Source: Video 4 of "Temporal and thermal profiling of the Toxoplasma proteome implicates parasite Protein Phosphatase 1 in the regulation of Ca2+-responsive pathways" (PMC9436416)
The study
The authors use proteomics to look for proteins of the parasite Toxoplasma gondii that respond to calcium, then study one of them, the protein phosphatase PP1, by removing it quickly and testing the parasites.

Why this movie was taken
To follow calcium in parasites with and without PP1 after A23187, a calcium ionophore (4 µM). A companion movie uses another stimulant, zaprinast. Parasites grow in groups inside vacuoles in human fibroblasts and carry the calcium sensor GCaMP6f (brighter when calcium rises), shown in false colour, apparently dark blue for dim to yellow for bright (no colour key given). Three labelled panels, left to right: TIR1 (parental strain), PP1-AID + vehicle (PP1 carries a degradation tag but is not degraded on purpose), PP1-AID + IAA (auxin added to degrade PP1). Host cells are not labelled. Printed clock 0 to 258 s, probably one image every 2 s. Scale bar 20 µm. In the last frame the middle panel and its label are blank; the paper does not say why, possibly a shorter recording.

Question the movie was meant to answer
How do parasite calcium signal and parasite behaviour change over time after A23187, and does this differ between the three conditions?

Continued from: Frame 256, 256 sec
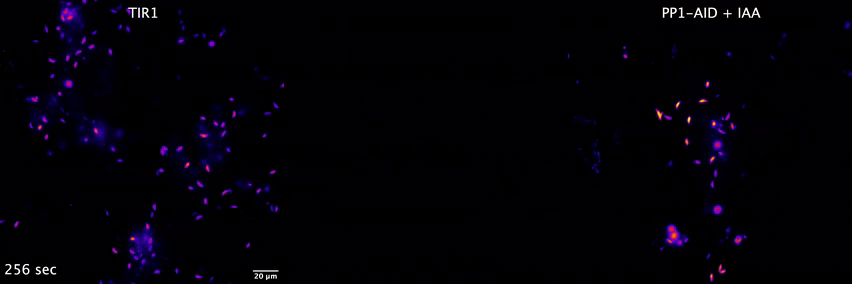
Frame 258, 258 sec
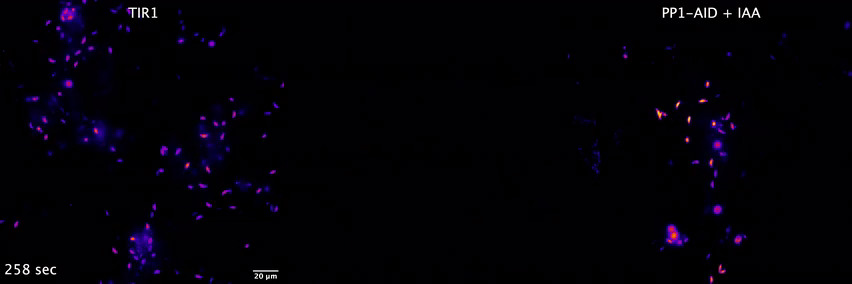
Parasites that left their vacuoles more than two and a half minutes ago can still drive their motor, though most pause at any moment. Next to the emptied large TIR1 cluster, one parasite swings from oblique to nearly horizontal and another turns while advancing about 4 µm in 2 s, a speed that fits gliding. Their neighbours stay put with equal or brighter GCaMP6f signal, so calcium level again does not pick out the movers.

With IAA, the outer parasites hold their second calcium rise. A dimmer one shifts against its bright neighbour and another, nearer the spray's origin, turns upright, so some motility probably persists there too. The packed pair in the granular patch ends as it has been since about 100 s, without moving.

By the end, A23187 has raised calcium and triggered egress in all three conditions. PP1 is therefore probably not absolutely required once calcium is supplied directly, unless residual PP1 sufficed. The renewed rise with auxin remains only suggestive in one field, and incomplete exit is not confined to auxin, since a few compact bodies were left in TIR1 and in the last vehicle images too.

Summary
Toxoplasma parasites keep resting cytosolic calcium low. In other work, a rise activates kinases that drive microneme secretion, vacuole rupture and actin-myosin gliding. A23187 raises calcium directly, largely bypassing upstream cGMP signalling.

Intact vacuole groups were dim at 0 s. Scattered TIR1 parasites brightened from about 22-28 s and rosettes from about 34-44 s. A few parasites given auxin brightened from about 30 s and more by 44 s, and vehicle parasites rose clearly at 60-72 s. Calcium climbed vacuole by vacuole, probably reflecting uneven ionophore loading, and preceded exit. TIR1 parasites began egressing at about 76-86 s and had opened most of the large cluster by about 104 s. With auxin, small vacuoles opened from about 94-104 s and the brightest burst at 116 s, while one packed pair of groups never moved. Vehicle parasites followed from 106-112 s, with the largest group leaving at about 132-160 s. Freed parasites partly dimmed and glided intermittently. Several given auxin brightened again from about 192 s and stayed bright.

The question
The movie answers this partly. In all three conditions GCaMP6f signal rose and parasites then egressed (86, 112 and 118 s, against 0 s). PP1 is therefore probably not absolutely required when A23187 supplies calcium, unless residual PP1 sufficed.

TIR1 responded and dispersed earliest, but auxin parasites rose and began leaving before vehicle ones, so lateness cannot be assigned to PP1 loss. In vacuoles that opened, exit usually followed the first rise by about 40-60 s in every condition. In the companion zaprinast movie, by contrast, most auxin parasites brightened only after about 110 s, some 50 s behind vehicle. That supports PP1 acting mainly upstream of, or on the way to, the calcium rise, with the ionophore bypassing much of the need. Vehicle lagged TIR1 there too, so the tag may have a partial effect. The second rise with auxin is a possible difference, seen in one field; unopened compact bodies remained in all three. Saturated signal, focus changes and the missing final vehicle frames limit comparison.

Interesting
1. Calcium rose twice in some parasites. Early responders that had faded jumped again within a few seconds at 84-96 s in TIR1 and auxin, and freed auxin parasites regained near-maximal signal from about 192 to 244 s. Calcium entry may add to store release; other work finds that extracellular calcium is needed for timely egress (PMC12611264). I am confident the signal rose, but not that PP1 loss caused the late rise. Track single parasites in replicate fields with a ratiometric sensor, then remove external calcium and complement PP1.

2. Calcium level predicted neither exit nor gliding well. One pair of groups given auxin stayed bright and motionless, while freed TIR1 parasites paused or moved at similar brightness. Secretion, attachment or local motor control may gate the response. I am fairly confident of the mismatch, less of its cause. Image calcium with a microneme secretion or F-actin reporter, and check that packed parasites are viable.

3. Neighbouring vacuoles often opened in succession, as in the large TIR1 cluster at 84-104 s. Perforin or host-cell damage may spread egress, but shared ionophore timing is equally plausible. Label host membranes, and mix wild-type with perforin-deficient parasites in the same host cell.

